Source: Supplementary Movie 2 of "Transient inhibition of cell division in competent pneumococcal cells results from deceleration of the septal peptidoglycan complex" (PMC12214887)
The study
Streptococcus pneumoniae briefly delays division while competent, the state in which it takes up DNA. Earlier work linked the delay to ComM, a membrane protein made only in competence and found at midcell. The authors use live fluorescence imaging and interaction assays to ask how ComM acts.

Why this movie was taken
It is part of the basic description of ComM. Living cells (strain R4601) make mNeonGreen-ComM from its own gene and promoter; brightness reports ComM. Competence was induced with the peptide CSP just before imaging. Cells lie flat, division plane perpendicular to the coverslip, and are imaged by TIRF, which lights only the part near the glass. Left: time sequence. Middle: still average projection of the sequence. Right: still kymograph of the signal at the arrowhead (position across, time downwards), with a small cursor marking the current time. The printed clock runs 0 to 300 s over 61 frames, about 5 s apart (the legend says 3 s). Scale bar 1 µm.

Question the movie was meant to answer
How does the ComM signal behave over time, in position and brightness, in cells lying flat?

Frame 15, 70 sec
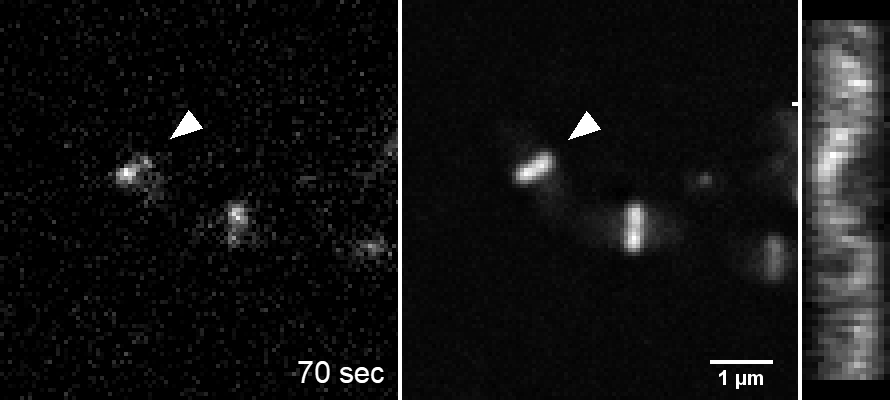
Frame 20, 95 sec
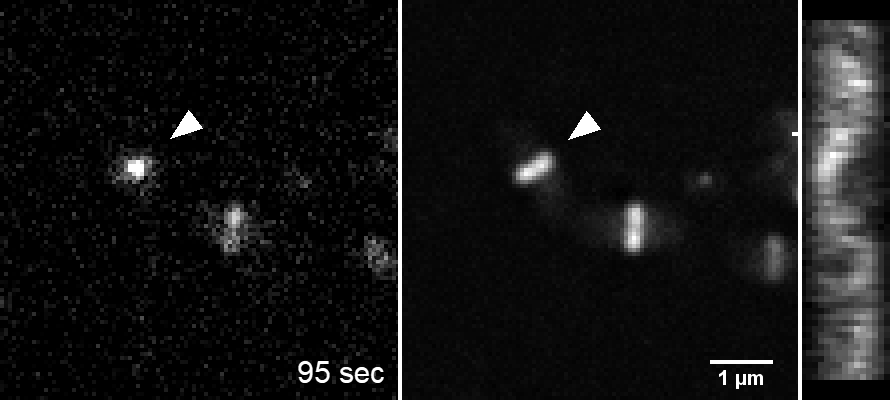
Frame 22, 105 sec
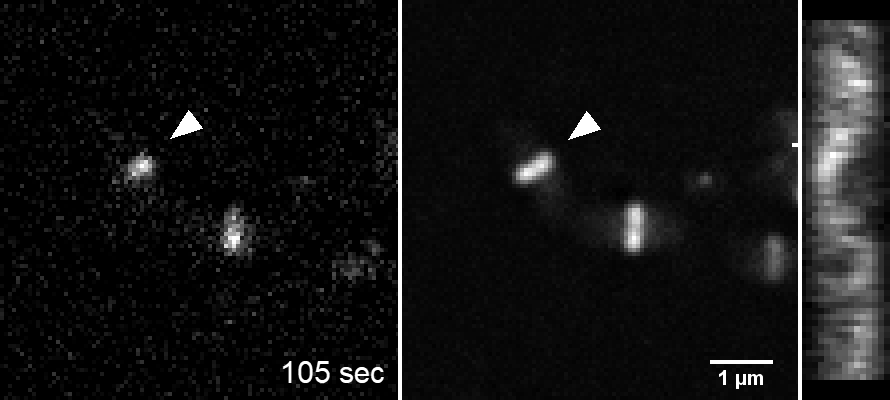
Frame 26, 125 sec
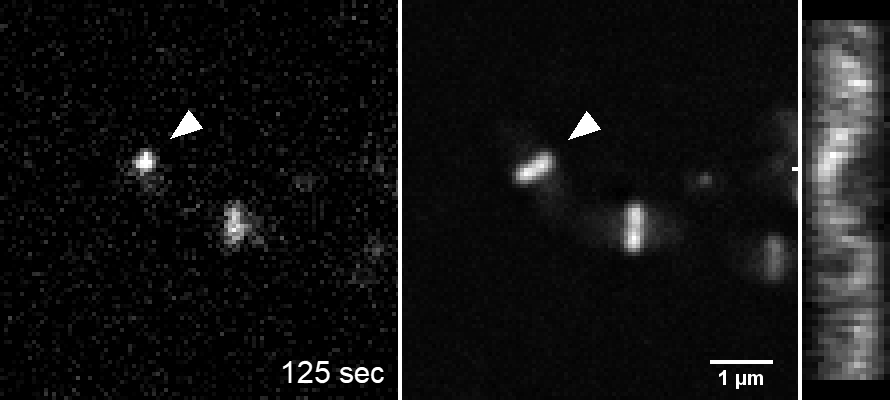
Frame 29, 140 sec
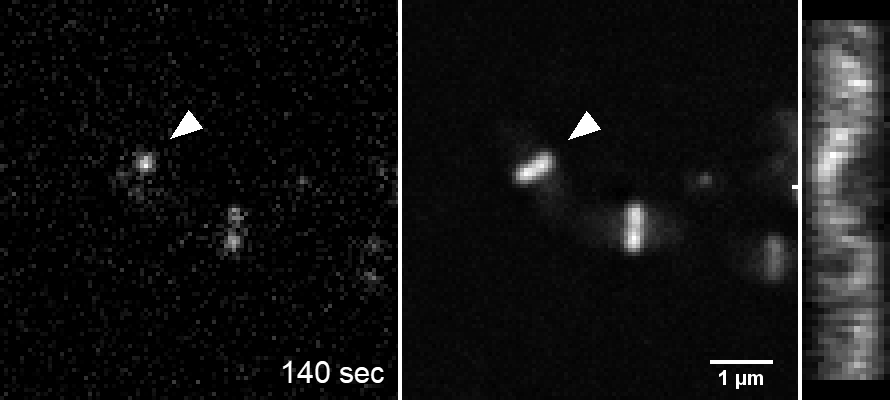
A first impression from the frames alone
A near-diffraction-limited ComM spot creeps slowly along the division site, then stops and breaks up in place. Seen: at 90 s ComM forms a bright streak. It condenses by 95 s and tightens to about 0.3 µm by 115 to 125 s. Its peak moves about 0.2 µm toward the arrowhead (roughly 5 to 6 nm/s on the printed clock), pauses by 130 s and dims sharply at 135 s with little further shift. The kymograph shows a continuous slanted trail at this time. Known from other work: pneumococcal FtsZ treadmilling (about 32 nm/s) and PBP2x (about 22 nm/s) are faster (PMC6386697). Inference: ComM may ride, or be bound by, a slow or stalling wall-synthesis complex. A slow ComM-bearing complex would be interesting because ComM is linked to the division delay. Uneven exchange along the band could also shift a spot's centre.

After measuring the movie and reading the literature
ComM spot drifts along division site, then stalls
In one cell a bright patch of the division-delaying protein ComM creeps about 0.2 µm along the division band in about 35 s and then sits still for about 25 s while fading; the creeping is the motion the paper already reports, and the stop, seen in 2 of 4 ComM bands checked, is not yet distinguishable from chance.

First, what fails. The trail is a single event in a single cell, and no test made here shows by itself that it is more than chance. Simulated random exchange of ComM along a band gave a straight run followed by a stall in 3.5-20% of traces, and shuffling real columns did so in 15% for this cell and 6% for its neighbour. The tests that would decide it (single molecules, two colours, inhibitors) cannot be run on these files.

What is seen is solid. In the arrowed cell, ComM signal gathers from a streak 432 nm long into a spot near the resolution limit, and its centre moves from -16 nm to +185 nm between frames 19 and 26. The speed is 5.7±0.4 nm/s on the printed clock. The spot then stays put from frame 26 to 31 (-0.8±2.4 nm per frame), dims, and becomes diffuse. It is not drift: the neighbour's shifts are uncorrelated. Part of the dimming may be shared, since the two cells' signals correlate at 0.32 after detrending.

The directed part is the paper's own result. It reports ComM patches moving both ways at 12.2±5.3 nm/s in 812 trajectories, slowed by methicillin, at speeds matching PBP2x in competent cells. The trail measured here is slow but within that spread, and lies in the kymograph the authors chose to display. That ComM rides a slowed wall-synthesis complex is their conclusion; in this cell it is inferred, not tested.

The stop is not described in the parts of the paper read. Counted by one rule, 2 of 4 ComM runs in 4 bands ended in a stall: this one, and one patch in face-on Movie 1 that ran at 8.2 nm/s and then held while fading. Two other cells in the main movie showed none. By the same rule 0 of 2 PBP2x, 0 of 2 FtsW and 2 of 8 FtsZ runs stalled, so nothing marks stalling as special to ComM. Leaving the TIRF layer is a poor sole explanation, because the spot should have reached 280-310 nm and Movie 1 has no such edge. Exchange of molecules at a fixed site is open.

The nearest known run-then-stop is B. subtilis PBP2B, where 12% of runs end by becoming immobile. What remains new is two ComM events of that kind, unproven. Conclusion: a real trail, chiefly the published ComM motion; the stalling idea is a weak lead that needs stall counts in many cells with and without ComM.

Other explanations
(1) Uneven random exchange along the band, about 25% for the run and 35% for run plus halt: reproduces run plus stall in 3.5-20% (simulation) and 6-15% (shuffles); only 0-4% when the spot must be as narrow. Not excluded by this movie; argued against by the paper's drug result. (2) Spot rolling out of the TIRF layer at the curved edge, about 15% for the halt: continued motion should have taken it to about 280-310 nm and 146-226 nm deep in 25 s; it stayed at 160-185 nm, and the mean-band half-maximum is at 286 nm. The Movie 1 stop has no such edge. (3) Replacement of the moving patch by new ComM at a fixed site, about 15%: not separable without single molecules. (4) Rocking or drift, about 3% (correlation 0.04). (5) Shared brightness change or bleaching for the fade: A and B signals correlate at 0.66 raw, 0.32 after detrending, 0.21 frame to frame; so bleaching and some shared flicker contribute, but B does not show the same steep fall (8804, 10773, 7077, 8161 in frames 25-28). The drop may be partly common.

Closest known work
Nearest: PMC12214887 (source; opened): same ComM motion and motor; not the halt. PMC10994842 (opened, passages): B. subtilis PBP2B moves at about 13 nm/s; 12±2% of runs end by becoming immobile; immobile lifetime 48±3 s; single molecules, other protein and species. PMC6386697 (opened, passages): pneumococcal PBP2x moves directionally at about 22 nm/s for 18 to >30 s; static FtsZ molecules; no ComM. PMC10994846 (opened, passages): S. aureus FtsW, PBP1 and DivIB move together. PMC5696345 (opened, passages): ComM at midcell delays division; no dynamics. PMC9525312 (abstract only): E. coli FtsN at about 9 nm/s. Left as new: only the run-ending stall of a ComM patch, in 2 events.

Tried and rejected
Stage drift (0.04). Repeated frames (none). A special slow ComM class: speed lies within the published spread. TIRF edge as sole cause of the halt. ComM-specific stalling: FtsZ bands also score 2 of 8. Statistical significance of the trail on its own: failed. A check (first null model) returned nothing and was rerun as a check. A check's PBP2x and FtsW check included an arrowhead region; replaced by a check. The run finder has low sensitivity: 2 runs in 5 PBP2x bands and 2 in 9 FtsW bands, and its 8 frames span 35 s here but 21 s there, so its silence is weak. Not possible with these files: single-molecule tracking, two-colour imaging, drug treatment, raw frame interval.

